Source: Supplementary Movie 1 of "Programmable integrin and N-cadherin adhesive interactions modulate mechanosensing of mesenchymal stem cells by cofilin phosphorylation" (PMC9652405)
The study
The authors build a PEG hydrogel carrying DNA strands, to which peptides joined to matching DNA can be attached by hybridization and later removed with a displacement strand. RGD (from fibronectin) mimics cell-matrix contact; HAVDI (from N-cadherin) mimics cell-cell contact. They use the gel to study how human mesenchymal stem cells (hMSCs) sense mechanical cues.

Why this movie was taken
It is part of the basic description of the platform. Live hMSCs on one substrate are filmed during a switch from "ON" (gel carrying RGD only) to "Dual ON" (RGD plus HAVDI), made by adding HAVDI-DNA. The HAVDI carries the dye TAMRA, so red reports the labelled peptide; the cells carry no stated marker. Left panel: transmitted-light view of the cells (it looks like phase contrast). Right panel: TAMRA fluorescence, with the state name and clock printed. One image every 2 min, 0 to 40 min, 21 frames. Scale bar 100 µm. Gel stiffness is not stated for this movie.

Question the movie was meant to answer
Does the TAMRA signal change over time during the switch, when and where in the field, and do the cells look any different meanwhile?

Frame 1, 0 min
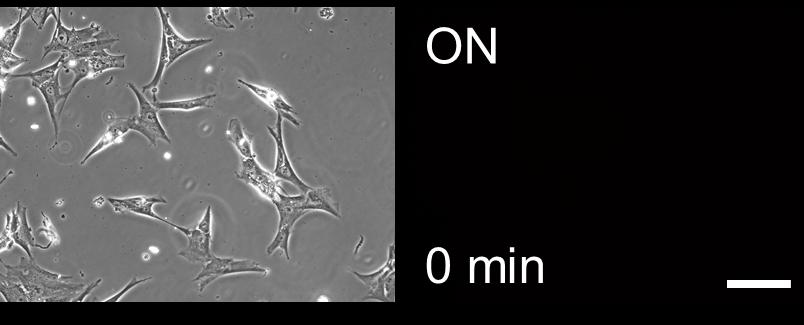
The human mesenchymal stem cells here are gripping a PEG gel whose only adhesive cue is RGD, the fibronectin motif. In adherent cells generally, integrins bind RGD, cluster into focal adhesions and couple to actomyosin, so the cell pulls on its substrate and reads the resistance. These cells fit that state: they are spread into spindles and triangles with long tapered processes, the form expected of cells under tension between a few anchored ends, though adhesions and actin are not labelled. Many touch neighbours in chains and small clusters, so some probably already have native N-cadherin contacts, while bare gel lies between groups. A few compact, bright bodies are probably rounded or loosely attached cells, or debris.

The gel also carries DNA strands waiting for a complementary partner. Adding HAVDI-DNA should let hybridization display the N-cadherin motif beside RGD, offering cells a contact-like cue from below; in other work on hydrogels, HAVDI engages N-cadherin and lowers the contractile response to stiffness. At 0 min the TAMRA channel is dark, over cells and open gel alike, so no labelled HAVDI is detectable and cell autofluorescence is negligible at this display setting. This is the RGD-only baseline; later signal will report where the peptide is, not whether cadherins have bound it.

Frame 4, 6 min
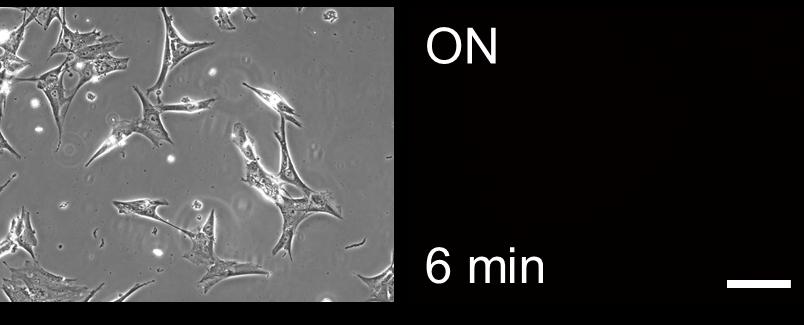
The stem cells are still on RGD alone, and most keep their spread shapes and neighbour links, but a few are already pulling in thin ends. After allowing for a common jump of about 8 µm shared by all cells between 2 and 4 min, which is stage shift rather than migration, the outer tip of the spindle that abuts the branching cell has withdrawn about 8 µm. The lower tip of the polygonal cell in the crowded group, the spikes of the lower cluster and the outer flap of the long cell beside the branched pair have moved in by only about 2-5 µm. Small tip retractions suggest local adhesions letting go under tension while most integrin anchorage holds; handling or imaging conditions could contribute.

TAMRA-HAVDI is not yet convincingly on the gel. From 4 min the field may be lifting very faintly, with no cell outlines, but this is at the limit of the display and the label still reads ON. It therefore gives no evidence that HAVDI drives these retractions.

Several compact bodies, including a curled fragment beside one cluster, vanish within 2 min and others drift through, so they were loose material carried by moving medium, while the small bright ovals stay put and are probably attached.

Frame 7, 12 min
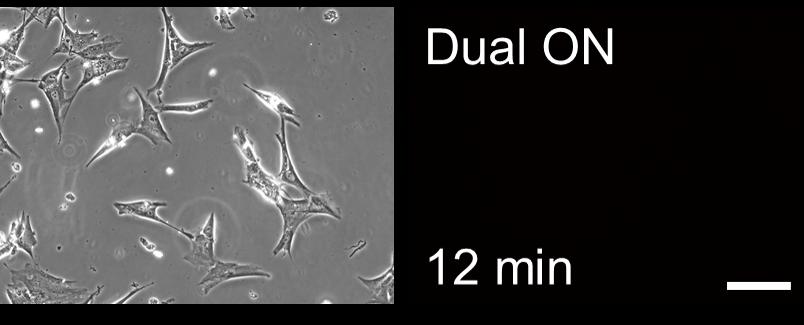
The stem cells are retracting, and they are doing so before any HAVDI is detectable. The polygonal cell of the crowded group pulls its lower tip in, now about 14 µm short of its starting point. The thin sheet of cytoplasm joining its upper side to its neighbours is withdrawing and opening bare gel between them, their facing edges moving from about 21 to 28 µm apart since 6 min. The abutting spindle has now shortened by about 12 µm at its outer end, and the flap of the long cell beside the branched pair has narrowed and withdrawn about 8 µm. Retraction in several separate groups suggests that contractile tension is outpacing adhesion at weak edges, perhaps after a temperature, pH or medium disturbance; neither force nor adhesion is labelled.

The printed label moved to "Dual ON" at 10 min and probably marks HAVDI-DNA addition, yet TAMRA stays dark over cells and bare gel through 12 min. The earlier faint lift disappears at 10 min and returns at 12, so it is best read as display flicker. DNA pairing is generally fast once strands meet, so mixing and diffusion probably set this delay.

One bright round body has rolled about 20 µm since 6 min, so it was only loosely held. Other loose bodies still drift, showing that the medium is moving.

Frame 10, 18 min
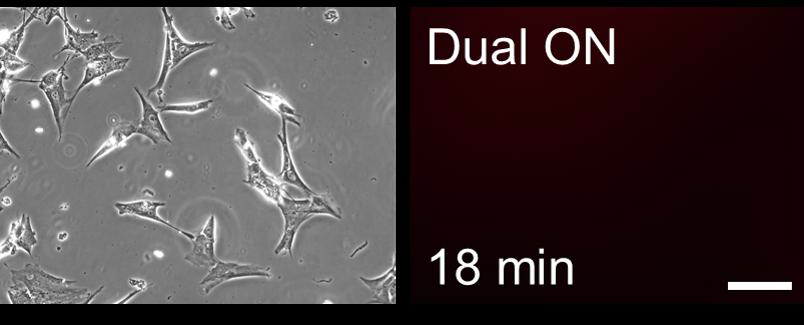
TAMRA-labelled HAVDI-DNA is now reaching this field, so a cadherin-like cue is probably beginning to join RGD beneath the stem cells. TAMRA is still dark at 14 min, lifts faintly at 16 min and is clear by 18 min, about 6-8 min after the label switched. It is strongest around the crowded group and the tall triangular cell beside it, and fades toward the sparser opposite corner. This smooth gradient crosses cells and bare gel alike, with no cell outlines, so it probably reflects peptide spreading in from one side by mixing and diffusion rather than cells collecting it; uneven illumination could contribute. Free peptide and peptide hybridized to gel strands would look the same here.

At the same time the crowded group comes apart at one contact. The broad sheet that linked the polygonal cell to its upper neighbours has withdrawn by 16-18 min, leaving only thin strands across the gap, which look like retraction fibres; such fibres are integrin-based attachments in other cells (PMC10920918). The polygonal cell's body becomes compact and bright-edged as it rounds up. In the lower cluster, one cell's pointed foot is also drawing off the large flat cell. These withdrawals began while TAMRA was dark, so the arriving peptide cannot be assumed to cause them.

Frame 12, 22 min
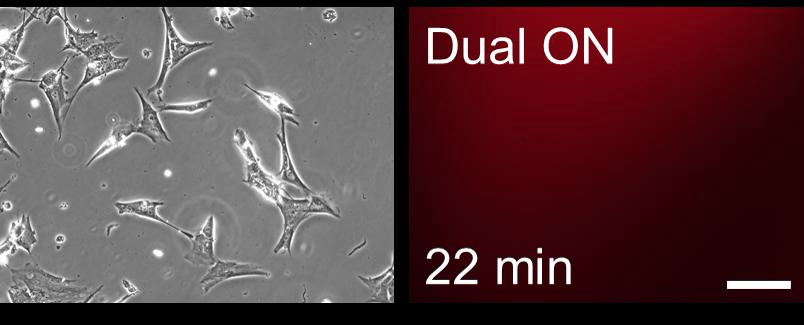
HAVDI-DNA is now arriving quickly around the stem cells: TAMRA brightens at 20 min and by a larger step at 22 min, with no sign of a plateau. The local supply is therefore still growing, and the gel's docking strands are probably not yet full, though dye in the overlying medium could hide any saturation there.

The gradient has steepened. Signal peaks around the tall triangular cell and the bare gel beside it, while the crowded group is dimmer and the far sparse corner has only about a quarter of the peak signal. This favours delivery from one side over cell uptake. Diffusion of a small DNA-peptide across roughly 600 µm should take tens of minutes, so a gradient this lasting is plausible; drifting loose bodies suggest that flow also contributes.

The polygonal cell of the crowded group continues to draw away: its broken process now ends on bare gel, short of its former neighbours, though faint strands still span the gap. Elsewhere tips creep in by only a micrometre or so, and most other contacts hold. Retraction has thus slowed in several cells while peptide rises, which gives no sign that HAVDI accelerates it.

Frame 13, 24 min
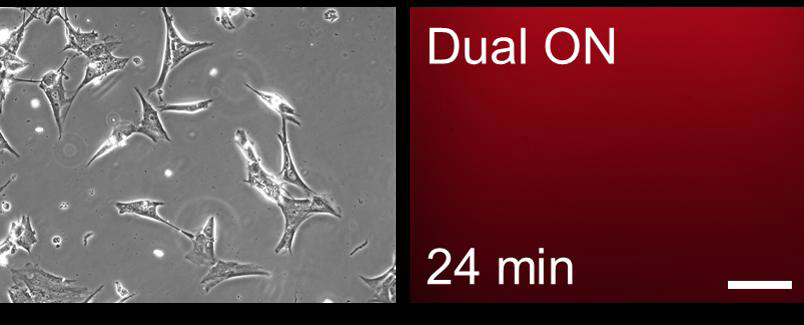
TAMRA-HAVDI-DNA has now spread around nearly all the stem cells in the field, probably carried by the medium. In 2 min the label rises strongly over the sparse gel beyond the branched cells, dim until now, so the gradient no longer falls diagonally but runs from the upper cell groups down to the lower ones. A small DNA-peptide should diffuse only about 200 µm in that time, so this broad reorientation points to convection. The 22 min note therefore gave diffusion too much weight, and loose fragments still shifting between frames agree with flow.

Every region brightens and none fades, so the turn could come from free peptide in moving medium, from new peptide hybridizing where that medium arrives, or both. The bound share is unknown. The rise shows no plateau.

The cells change little in these 2 min. The gap between the polygonal cell and its former neighbours widens by about a micrometre, while most outlines and contacts hold in strongly and weakly labelled areas alike. This steady creep, already under way before the label appeared, does not speed up as the peptide floods in.

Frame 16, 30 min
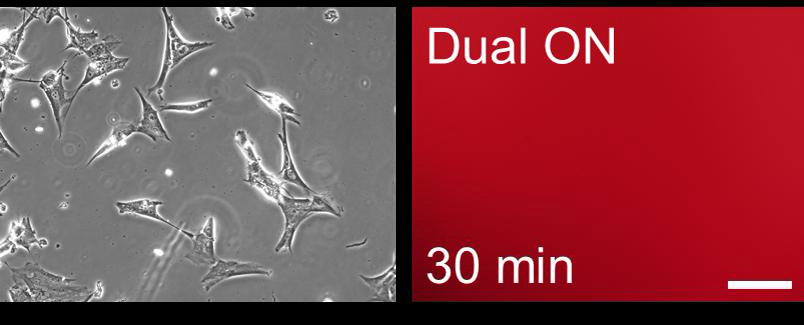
Nearly all the stem cells now sit in abundant TAMRA-HAVDI-DNA, so the cadherin-like cue is available across this field, though how much has hybridized beside RGD remains unknown. Most of the rise comes from 24 to 28 min. By 30 min the brightest side barely gains while the dimmer areas catch up, so the label is evening out. That could mean the medium is becoming well mixed or the docking strands are filling, but the display may also be near its ceiling.

The gradient has turned again, now weakest around the lower cluster beside the large flat cell. An out-of-focus streak, apparently one drifting object, crosses the lower gel toward that same side by roughly 170 µm per 2 min, supporting convective delivery of free peptide.

Cells in the lower cluster, the least labelled, keep contracting: the cluster's spikes shorten by about another 3 µm, its body looks more compact, and its foot has pulled clear of the large flat cell apart from thin trailing strands. The polygonal cell of the crowded group also stays rounded and apart from its former neighbours. Most other cells hold their shape. Retraction continuing where the label is weakest argues against a simple link to local peptide level.

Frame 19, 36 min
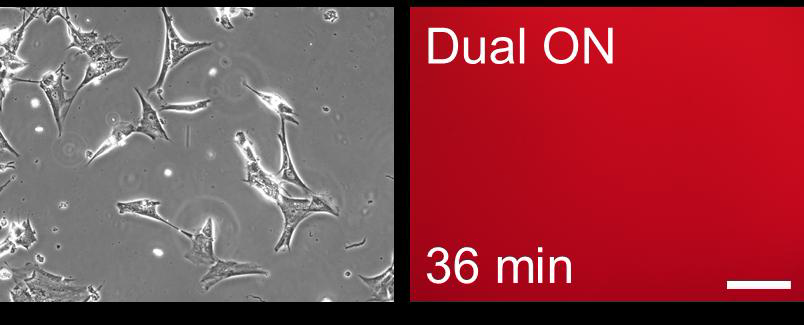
TAMRA-HAVDI-DNA is still accumulating around the stem cells, now more slowly and over a shallower gradient. By 34 min the weakly labelled gel around the lower cluster and large flat cell has largely filled in, and by 36 min the sparse gel beyond the branched cells is brighter than anything at 30 min. The earlier slowing was therefore not the display ceiling or full docking strands, but probably a pause in local delivery.

The remaining gradient keeps turning: between 34 and 36 min the signal over the lower part of the crowded group falls by about 6% while that over the tall triangular cell rises by about 10%. Opposite changes in one frame are not whole-field flicker and fit free peptide stirred in the medium, where loose fragments still come and go, over an unknown bound fraction. Only a wash would separate the two.

The slow retraction persists. The gap in the crowded group has widened by about 4 µm since 30 min, to about 46 µm, and the lower cluster's spikes shorten a little more as its cells round up. Most other cells keep their outlines and contacts. RGD anchorage holds overall but is not static, and nothing here identifies the change as N-cadherin signalling.

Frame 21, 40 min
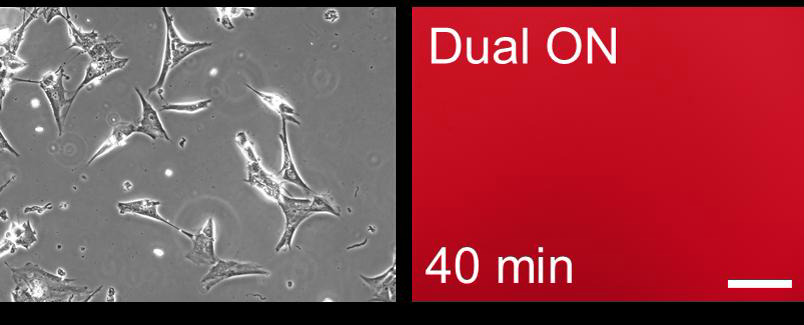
TAMRA-HAVDI-DNA is still rising around the stem cells as the movie ends, so delivery has not visibly reached steady state 30 min after the label switched. The crowded group, dimmer at 36 min, brightens clearly by 38 min and a little more by 40 min, so that dip was local and temporary. The dimmest area is now the gel beside and below the three-cell chain, no longer the lower cluster. This fresh turn of a shallow gradient again suggests stirred free peptide over an unknown bound fraction.

The cells end slightly more contracted than they began. The edges that parted in the crowded group are about 48 µm apart, against 18 µm at the start; the polygonal cell's lower tip has withdrawn about 23 µm and the spindle's outer tip about 14 µm. The spindle's inner end has narrowed to a fine point at the edge of the branching cell. A small hook at one triangular cell's tip at 38 min is gone at 40 min, with a loose fragment nearby, so it was probably passing debris.

Most cells remain attached, so RGD anchorage broadly survives. The movie shows labelled HAVDI becoming available, not cadherin binding. In related work, immobilized HAVDI left hMSC area unchanged on PEG gels (PMC8553821) but reduced spreading on lipid bilayers at 24 h (PMC11479646); neither tests this early retraction.

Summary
The mesenchymal stem cells rest on a gel that first offers only RGD, which integrins generally bind to anchor cells and transmit actomyosin tension. Some cells retract from the first minutes: tips and thin edges withdraw fastest up to about 16-18 min, then creep. TAMRA is essentially dark to 14 min. The label changes to "Dual ON" at 10 min, but HAVDI-DNA becomes detectable only at 16-18 min. It rises fastest from about 20 to 28 min, slows near 30 min and is still climbing at 40 min. Its early gradient is strong, changes direction and then becomes shallow, which favours delivery by stirred medium as well as diffusion. Hybridization should place the cadherin-like motif beside RGD, but free and bound peptide are not separated here. One contact in the crowded group opens, leaving thin strands, and a foot pulls off the large flat cell. Most cells stay attached. Cadherin binding and contractility are not visible.

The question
The movie answers this clearly for the timing of TAMRA, and partly for its location and cell effects. Signal is absent at 0 and 12 min, clear by 18 min, strong but graded at 22 min, field-wide at 30 min and highest at 40 min. It covers cells and bare gel without cell outlines; it is initially strongest on one side, then nearly even. The cells do look different by the end: several have shorter processes, and some are rounder or have lost a contact. Because this began before peptide was detectable and slowed as peptide rose, the movie does not tie it to HAVDI. It shows peptide arrival without gross detachment, but not how much is bound, whether cadherins engage it, or whether cells respond later.

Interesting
First, retraction precedes the label. By 12 min the polygonal cell's tip had withdrawn about 14 µm, the spindle's outer tip about 12 µm and the long cell's flap about 8 µm, after drift correction. Handling, temperature or pH change, or ordinary tip retraction could explain it. Confidence that it happened is high, its cause is open; a vehicle-only addition and an unswitched RGD gel would test it.

Second, the crowded group's contact opens from about 8 to 18 min, its facing edges going from about 18 to 36 µm apart, then 48 µm by 40 min. Soluble HAVDI blocked N-cadherin in hMSCs at 1 mM (PMC8553821), and HAV peptides can be antagonists or agonists depending on form (PMC8927039). Opening began before detectable peptide, so pulling by the retracting cells is a likelier start; a later contribution is not excluded. N-cadherin imaging with free, tethered and scrambled peptide would help.

Third, TAMRA shows neither cell-shaped enrichment nor exclusion. This argues against strong uptake, but bright medium could mask weak uptake or exclusion beneath adhesions. Confidence is moderate; washing, confocal sections and displacement-strand release would separate medium, gel and cell-associated peptide.

